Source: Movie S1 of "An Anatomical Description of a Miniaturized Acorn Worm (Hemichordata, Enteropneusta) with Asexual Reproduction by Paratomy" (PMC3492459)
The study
The authors describe the anatomy, reproduction and phylogenetic position of an acorn worm (Hemichordata, Enteropneusta), Meioglossus psammophilus, that lives between sand grains. They collected it from coarse coral sand on shallow reefs in Belize and Bermuda and studied it by live observation, light, electron and confocal microscopy, and DNA sequencing.

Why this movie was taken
It is part of the basic description of the living animal. Wild-collected animals, extracted from the sand, are filmed in a petri dish through a dissecting microscope. There is no stain or fluorescent marker and no experimental treatment; colours are natural. The paper describes the body as transparent with a yellow gut, and divided from front to back into proboscis, collar and trunk. Single panel; a label in the opening frame reads "Live Meioglossus, dissecting scope". There is no scale bar or clock; measured animals were 0.26 to 0.61 mm long. Frame interval, playback speed and the collecting site of these animals are not stated.

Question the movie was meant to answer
What do the live animals look like outside the sand, and how, if at all, do they move?

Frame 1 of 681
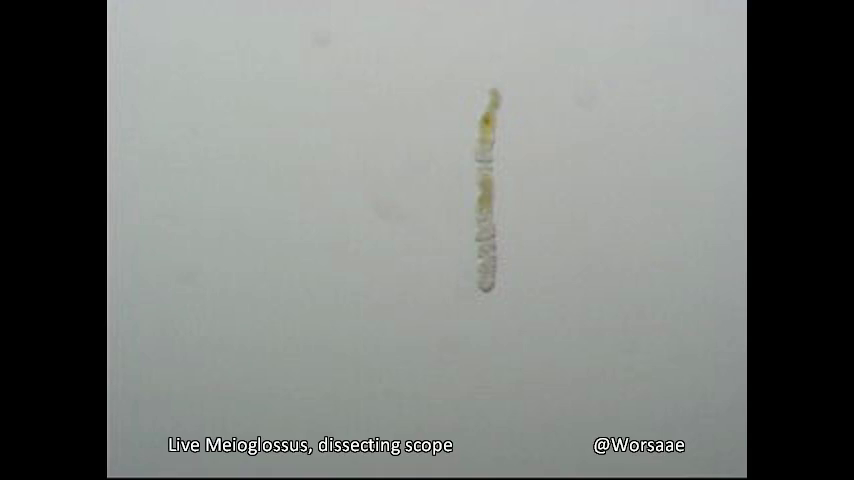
The animal is a meiofaunal acorn worm, a hemichordate small enough to live in the water-filled spaces between sand grains. Its body has three regions: a proboscis, which in larger enteropneusts probes and gathers food with cilia and mucus; a collar that carries the mouth; and a trunk that holds most of the gut. In other enteropneusts, a ciliated, mucus-secreting epidermis supports gliding, while muscles acting against fluid-filled coeloms bend, shorten and extend the body. A worm this small could probably travel largely on cilia, which suits crawling through narrow pores. Lifting it out of the sand tests what it can do without grains around it: glide, swim, writhe, or stay put.

At this moment a single worm lies extended and nearly straight, so it is not strongly contracted, with only its narrower end slightly bent. The transparent body wall exposes pigmented gut in two stretches, with a paler zone between them. That gap could be an unpigmented or empty stretch of gut, a boundary between body regions, or possibly a site of division; this frame cannot tell. The opposite end is clear, granular and bluntly rounded. Which end is the proboscis is not yet certain, and the direction of travel may help decide. One still frame cannot show whether the worm is moving, and individual cilia are not resolved.

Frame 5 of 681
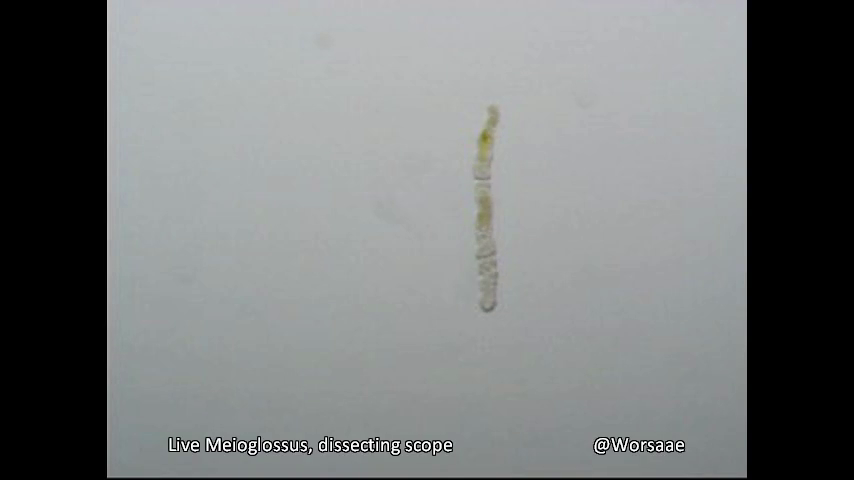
The worm is gliding, and the clear, blunt end leads. It advances by a little under a tenth of its body length while its overall length stays about the same, and no wave of bending or squeezing passes along it. Muscle-driven peristalsis or undulation should show as local thickening, shortening or bending. Smooth travel with so little change in shape instead fits many epidermal cilia beating together, probably against the dish floor or a thin mucus layer, although the cilia themselves are not resolved. Nothing that clearly belongs to the dish floor is visible as a reference, so a moving dish or a water current is not excluded over so short a stretch.

The leading direction makes the clear end the likely proboscis, with the narrow, bent end as the rear of the trunk. The pale zone and its sharp crosswise boundary travel with the body, so they belong to its anatomy rather than to a passing contraction. Whether they mark a division site remains open.

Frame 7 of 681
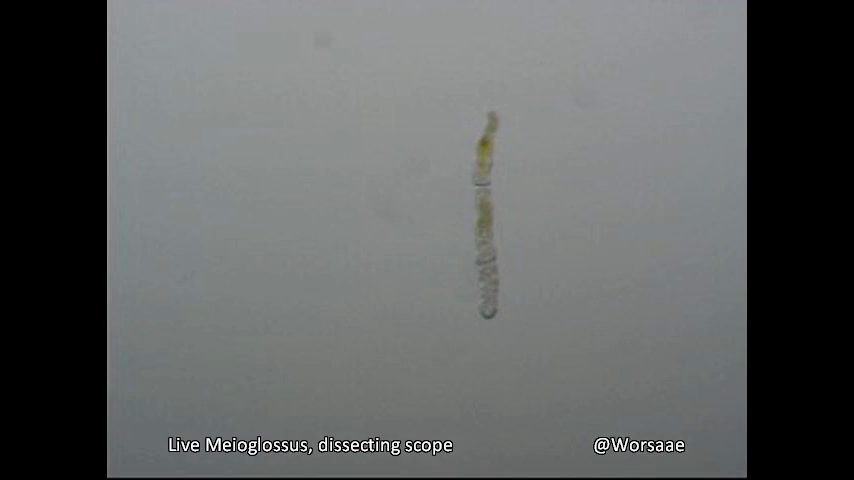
The worm keeps gliding proboscis-first at a roughly similar pace, covering about 3% of its body length in two frames. The front tip, the crosswise boundary and the tail tip all advance by nearly the same amount, so the body travels as a unit instead of extending in front and then pulling up the rear. That weakens the case for muscular crawling and again favours continuous thrust from epidermal cilia, probably spread along much of the body, though no cilia are resolved. Muscles may be doing little more than holding posture, since the slight bend near the tail persists.

The worm has no visible fixed landmark beside it, so dish movement or a current could still contribute, although travel straight along its own axis favours self-propulsion. The gut looks darker only because the whole field has dimmed, so this is not evidence of a change in its contents. The pale zone and boundary show no visible widening or separation, leaving their identity open.

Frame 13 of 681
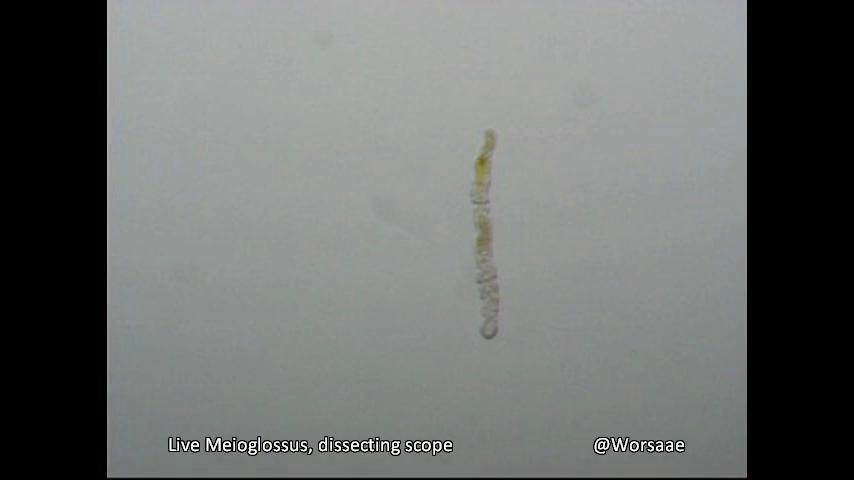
The worm continues its proboscis-first glide, covering roughly a tenth of its body length over six frames. Its average pace resembles that of the preceding interval, although uneven steps between frames may come from the video sampling, so they cannot be read as bursts of effort. Proboscis tip, crosswise boundary and tail tip advance almost together, and overall length stays within about 1%. Sustained travel without a cycle of shortening and extension strengthens the case for epidermal cilia as the main motor, although no cilia are resolved. Travel along the worm's own long axis also makes passive transport by a current less likely.

The trunk curves very slightly and its narrow rear keeps its bend. Muscles may be adjusting posture or steering, but no bending wave drives the body forward. The gut pigment lightens along with the whole field, consistent with its earlier darkening being an illumination effect. The pale zone and boundary travel unchanged, so this interval adds nothing on possible division.

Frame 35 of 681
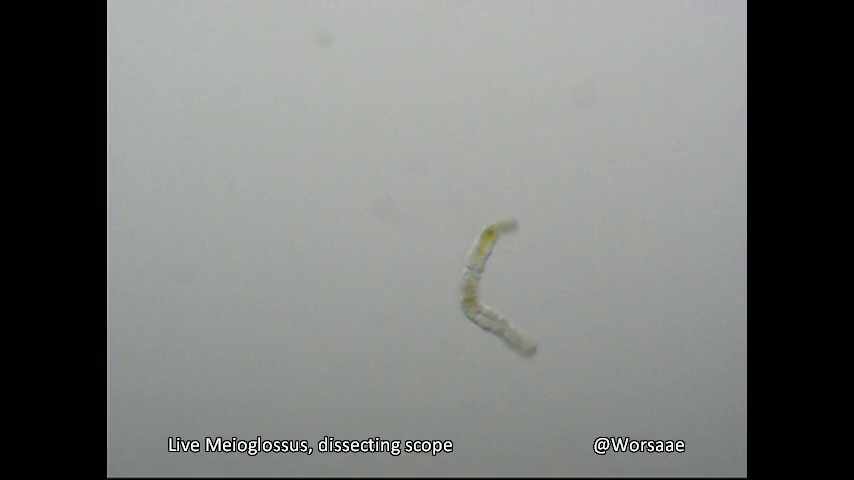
The worm glides on for about another quarter of a body length, slows, then abruptly throws itself into a C. The straight glide persists through most of the interval; within the last few frames the anterior body and narrow tail swing toward the same side. Longitudinal muscles on the inner side of the curve probably shorten against fluid-filled body cavities, bending the body there. The body also looks somewhat shorter, but its blurred ends may be tilting out of focus or moving fast, so true contraction is uncertain.

This shows muscle doing more than the posture-holding suggested earlier, while the preceding glide still fits ciliary thrust. The bend could begin a turn, an avoidance response or spontaneous writhing; no obstacle is visible. Between grains, such flexion could redirect the proboscis into another pore.

The sharpest anterior bend lies ahead of the crosswise boundary, which stays intact and does not act as the main hinge. That neither supports nor excludes division.

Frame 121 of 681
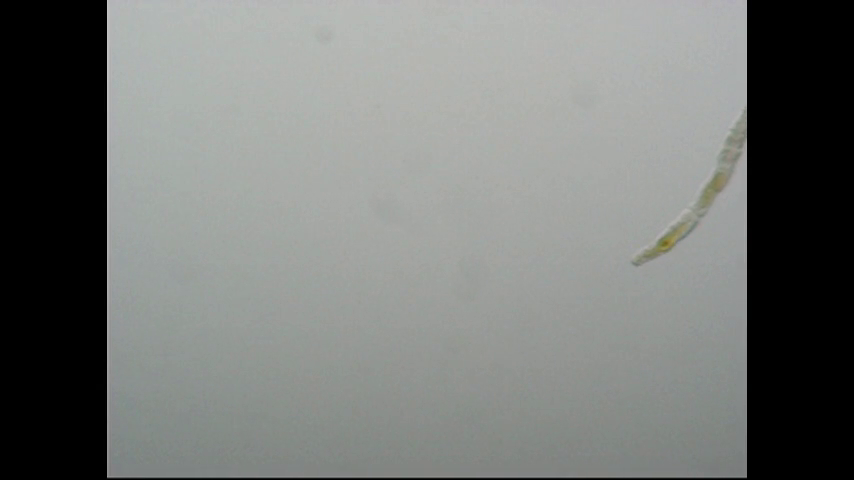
The worm's bend proves to be the start of a turn. It first tightens to a narrow fold, with the front and rear nearly side by side, then the proboscis swings through most of a reversal while the trunk opens into a shallow arc. The worm glides away headfirst until its front leaves the field, with the gut and tail following. Longitudinal muscles probably set this new heading, with cilia, still unresolved, again supplying thrust: the pace returns to about a quarter of a body length per 14 frames, much as before, without a travelling squeeze or undulation. This weakens the writhing explanation, though what triggered the turn is unknown.

Shortly before leaving view the proboscis rounds into a knob for a few frames and lengthens again, while the glide continues unslowed. Muscles probably shorten it against its coelomic fluid and then release it, so this shape change does not require stopping.

The crosswise boundary now looks like a narrow waist that persists as the trunk unbends. A clear section precedes pigmented gut on both sides of it. A dividing animal filmed at higher magnification in the same study has this repeated layout, and Meioglossus is known to reproduce by paratomy, forming a rear individual before separation (PMC11039715). The waist is therefore probably a division site, although organs behind it are not resolved and both halves still move as one.

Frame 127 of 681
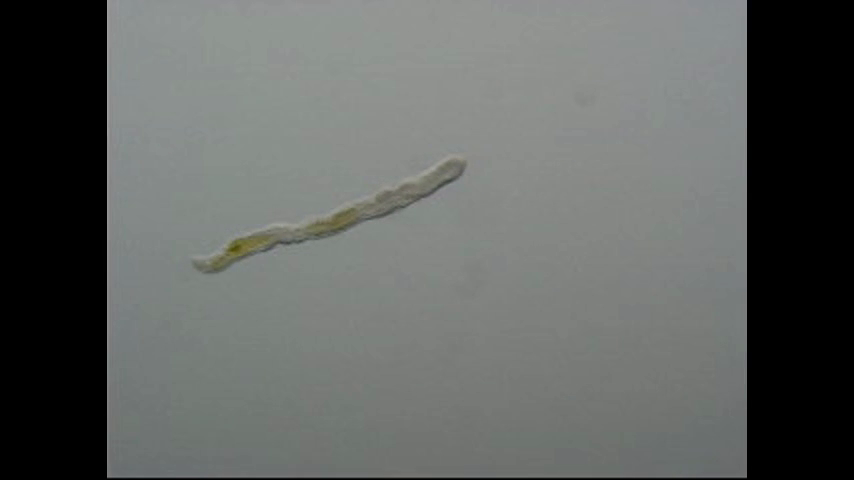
The worm is back in view and gliding slowly proboscis-first. Its sudden return after frame 121 is almost certainly a cut, not a swim back. It now appears about 1.4 times longer and also broader, which stretching alone would not do, so the view is probably enlarged by roughly a third; a second, larger animal is less likely, because the same waist, two pigmented gut stretches and dark spot in the rear gut reappear. It then advances about 3–4% of its body length in four frames, roughly half the earlier pace, with front and tail moving nearly together and no travelling squeeze, which still fits ciliary gliding. The comparison assumes that both clips play at the same rate. The tail tip hooks slightly more, probably by local muscle contraction.

The proboscis is elongated, as it was after its brief knob.

The clear section behind the waist probably contains the proboscis and collar forming for a rear individual, as in paratomy (division with new organs formed before separation), but neither is resolved.

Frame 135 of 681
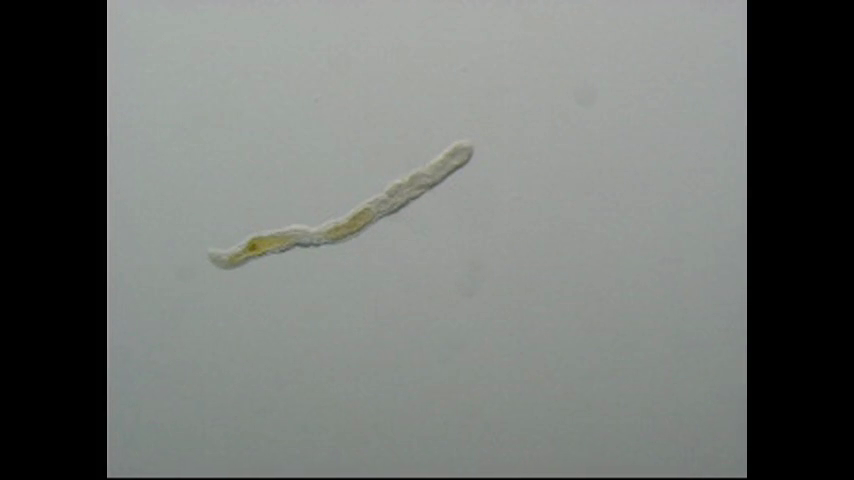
The worm is steering while it glides. Its front half swings by roughly 5–10° to a new heading while the rear half keeps close to the old one, so a shallow bend deepens around the front gut stretch and the waist. Longitudinal muscles on the inner side of the bend probably shorten slightly. This is a gentler, more gradual version of the muscular redirection seen in the earlier sharp turn.

The proboscis tip, the dark gut spot and the tail tip each advance about 5–6% of body length over these eight frames, as slow as just after the cut and less than half the earlier pace. The ends still move nearly together with no travelling squeeze, which again fits cilia for thrust and muscles for direction, though cilia remain unresolved.

The tail stays hooked. The waist neither narrows nor separates, and although the body flexes near it, both halves still travel as one, so this adds little for or against division.

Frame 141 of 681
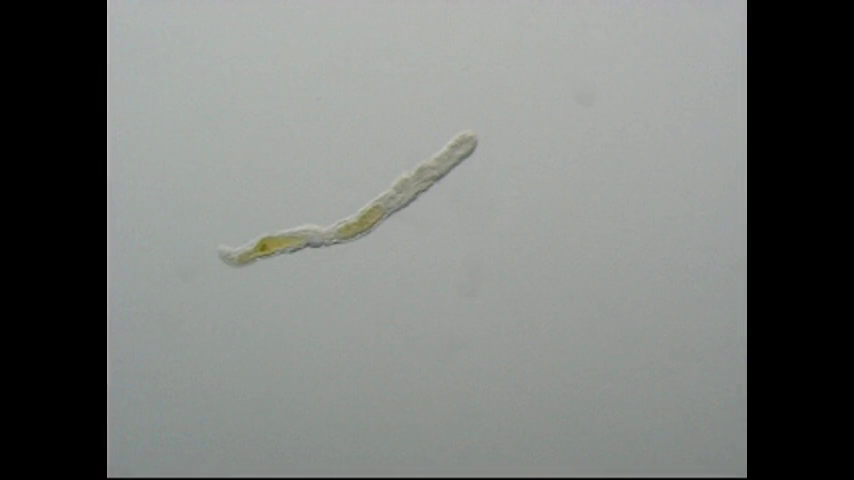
The worm keeps steering the same way as it glides. Its front half swings roughly another 5°, while the rear half largely keeps its old heading, so the bend around the waist and front gut stretch deepens. Sustained shortening of longitudinal muscles on the inner side of the curve would explain this slow, one-directional turn better than an undulation, in which the bend should travel or reverse.

The tail tip and dark gut spot advance about 4% of body length in six frames, matching the recent slow pace. The proboscis tip gains slightly less distance along its heading because part of its movement is sideways. The end-to-end distance falls by only about 1%, which bending can account for without a real contraction. Thrust therefore still probably comes from unresolved cilia.

A small shoulder in the clear front section, on the inner side of the bend, could be the proboscis–collar border or a compressed fold of body wall. The waist and tail hook persist, adding nothing new on division.

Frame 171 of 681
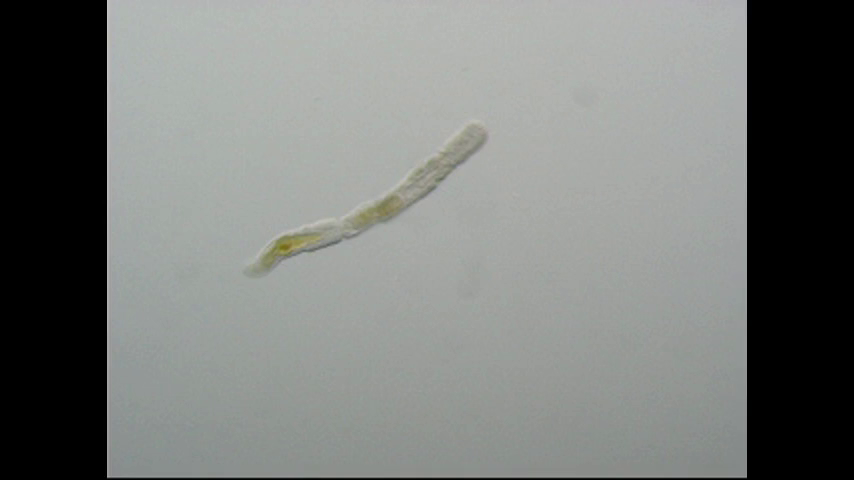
The worm stops gliding and reshapes its proboscis almost in place. The dark gut spot advances about 7% of body length, nearly all in the first half of the interval, so forward thrust probably weakens, either because cilia slow or because mucus holds the body; neither is resolved.

Around the stall, the proboscis tip swells and draws back into a round knob with a narrow neck behind it, then re-elongates. As the tip retreats, the gut stays nearly still and the animal shortens by only a few percent. Muscles probably shorten the proboscis against its coelomic fluid, which pushes the wall outward, and relaxation or circular muscle lengthens it again. Its return after the earlier knob favours active shape change over tilt alone; it could serve probing or anchoring between grains.

The bend around the waist eases instead of continuing to deepen, while the rear trunk bends more sharply and the blurred tail probably leaves the focal plane. The waist shows no sign of separating.

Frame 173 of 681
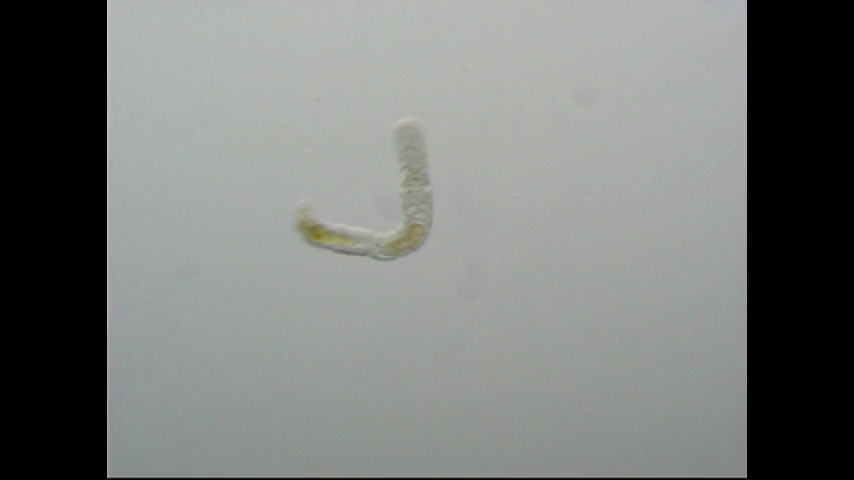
The worm breaks its stall with a sudden whole-body flexion. Within two frames it folds from a shallow curve into a J of roughly a right angle or slightly tighter. That is far too fast for the slow ciliary steering seen before, so a rapid contraction of longitudinal muscles along one side is likely, though a short cut in the film is not excluded. The tail flips from its earlier bend to the same side as the proboscis.

The proboscis tip draws back while the waist and dark gut spot shift forward. This weakens the idea that mucus was holding the rear in place. The body measures roughly a tenth shorter, and fine crosswise wrinkles now ring the clear front section, suggesting real shortening, although the blurred ends may be tilted or still moving. One notch there could be a collar border.

As in the earlier C-bend, the main hinge lies ahead of the waist, across the front gut stretch. The waist stays intact. The trigger is not visible.

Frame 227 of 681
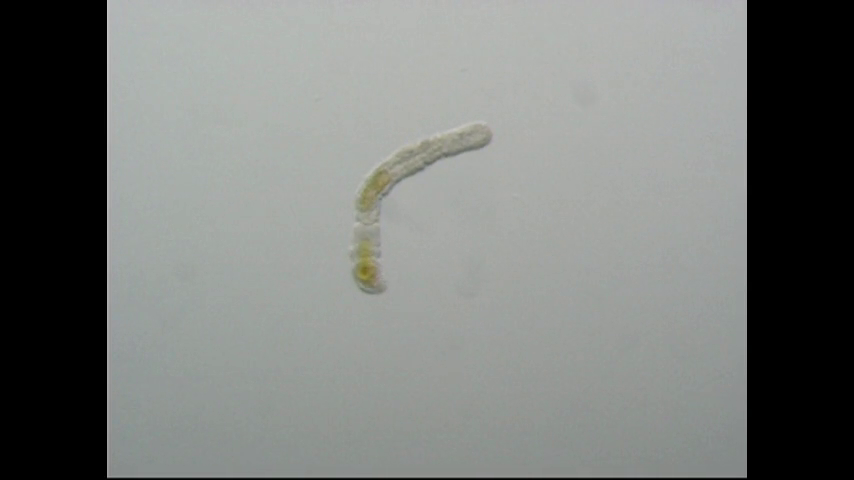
The worm first tightens its J into a narrow V within a few frames, then relaxes, rests, and swings abruptly the other way, all nearly in place. It opens over about 18 frames, but a bend of roughly 45° remains at the waist, with the front half straight and the rear half angled. The proboscis tip, waist and dark gut spot then barely move for about 20 frames, so gliding stays stalled. Next the tail hooks, and within about six frames the front sweeps by roughly 65° toward the side opposite the J. Longitudinal muscles probably relax on one flank before those on the other shorten. This single reversal of flexion brings little forward travel and looks more like reorientation or searching than undulatory swimming.

As the body opens, two crosswise steps remain in the clear front section. They probably bound a short collar behind the proboscis, rather than being mere compression wrinkles.

Behind the waist, the distance to the gut spot falls by about a fifth and the flanks pucker, while the front half keeps its length. Local contraction is likely, though tilting may add to it. The two halves can thus bend and change shape separately, as expected if the waist is a division site, although regional muscle control would suffice. They remain joined.

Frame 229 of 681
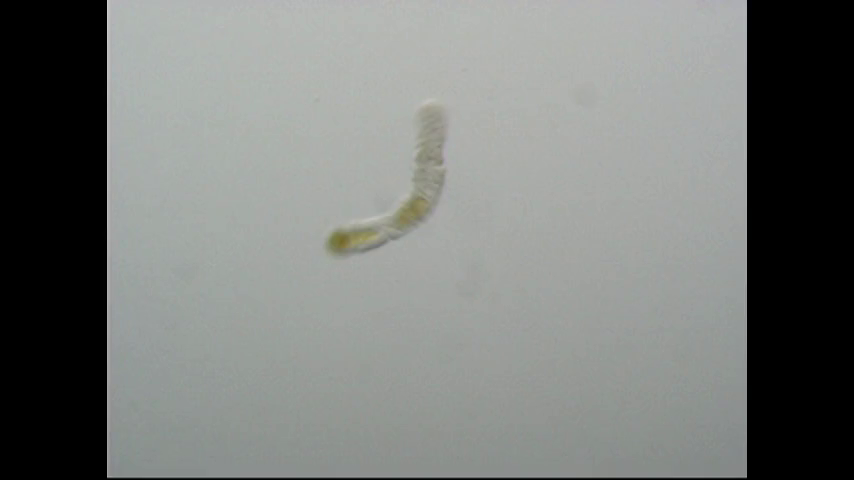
The worm snaps from one flexion into the opposite one within two frames. The front swings one way by roughly 65° and the rear the other by about 80°, pivoting around the front gut stretch, as expected if muscles bend a weakly anchored body from within. Longitudinal muscles along the newly concave flank probably shorten quickly while the opposite flank relaxes. Rolling over or a short cut in the film could also flip the curve.

The front half measures roughly a tenth shorter, and oblique wrinkles cross its clear section. This suggests real contraction, perhaps with some twisting, although the blurred tip may be tilted or still moving. Behind the waist, the pucker disappears and the earlier shortening partly reverses, so that change was temporary.

This second reversal makes repeated searching or writhing more plausible, but without sustained bending waves or clear forward travel it is not swimming. A marked notch persists near the probable collar, and the waist stays joined.

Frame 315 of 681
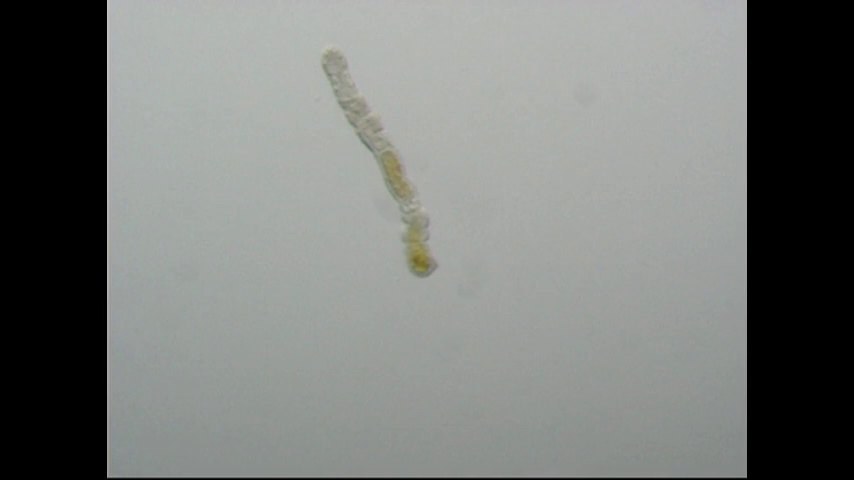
The worm first completes its fold, curling within about four frames into a tight U that brings proboscis and tail close together. Longitudinal muscles along the concave flank are probably still shortening. It then unbends and settles almost in place. Most of the straightening is done by about 20 frames into the interval, the front swinging first and the rear following, probably as that flank relaxes. After that the proboscis and tail drift only slightly, so gliding remains stalled. The front half is over 10% longer than in the last posture, though part of that gain may come from a tilted tip coming level.

The two halves then behave differently. The front keeps its length, while the region behind the waist first extends, then looks about 20% shorter. The distance from waist to dark gut spot hardly changes, so the loss lies in the clear tail behind the spot, which contracts or tilts out of the focal plane. With the front staying put, this is not a crawling cycle.

In the straightened body, a sharply pinched waist is followed by two clear, bulging lobes ahead of the rear gut. A dividing animal filmed at higher magnification in the same study shows two such lobes in the same place, so they are probably the small proboscis and collar of a rear individual forming by paratomy. They sit where the flanks puckered earlier, so contraction may exaggerate them, and the halves are still joined.

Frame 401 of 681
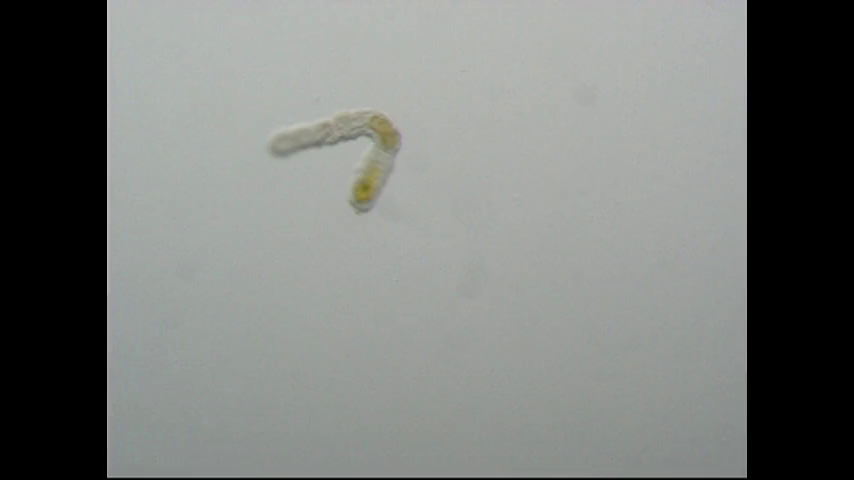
The worm ends its rest by bending at the waist, then folding abruptly. For about 60 frames it only sways slightly and creeps proboscis-first by several percent of body length, far slower than its early glide, perhaps with weak ciliary thrust or drift. The front then tilts in one quick step and more slowly afterwards, by roughly 20° in all, while the rear nearly keeps its heading, so the waist is briefly the main hinge. After a short pause, both ends swing toward each other within about four frames into a V of roughly 60°, with the main hinge now in the front gut stretch, as in the earlier rapid folds. Longitudinal muscles on the concave flank probably contract hard. Wrinkles gather there and the clear front looks shorter, though its blurred tip may be lifting.

The two lobes behind the waist persist through the rest and the waist bend, when the body is not strongly contracted. They fade only as the fold throws the rear out of focus, so the smoother flanks there say little. Such persistence favours a forming proboscis and collar over short-lived contraction folds. The waist stays joined.

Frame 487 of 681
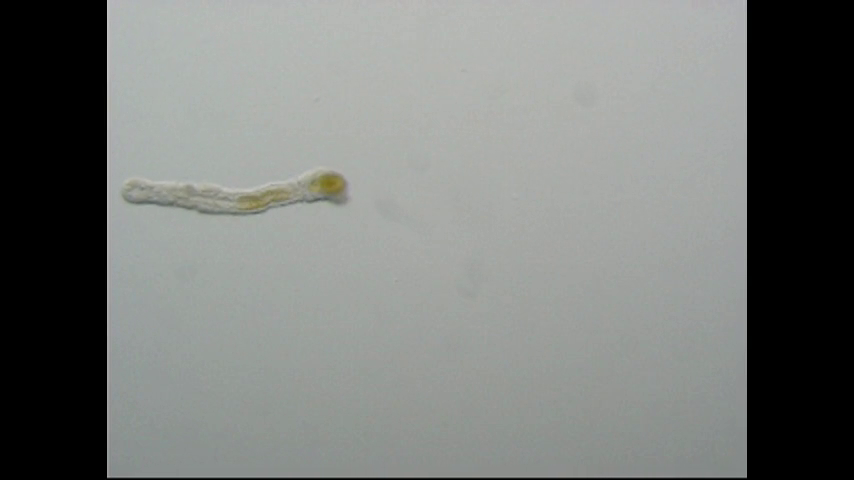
The worm releases its V-fold, searches with its front, then resumes gliding. Longitudinal muscles on the inner flank probably relax first at the front gut: that stretch straightens within 14 frames while a bend remains around the waist. The front then swings one way by roughly 10–15° and back by about 25°, as muscles probably aim the proboscis. Over the next 30 or so frames the tip and dark gut spot advance together by about a quarter of a body length, roughly half the pace of the early glide, with no travelling squeeze. This again fits unresolved cilia as the motor, so the long stall was reversible. Forward travel then nearly stops, and the proboscis rounds into a small knob, a milder version of its earlier ones.

The rear keeps bending, probably out of the focal plane, which would make its gut look rounder and hide the tail. Two crosswise boundaries seen in the clear front after unfolding again fit a short collar. The clear section behind the waist flexes separately, as a forming rear individual might, but the halves stay joined.

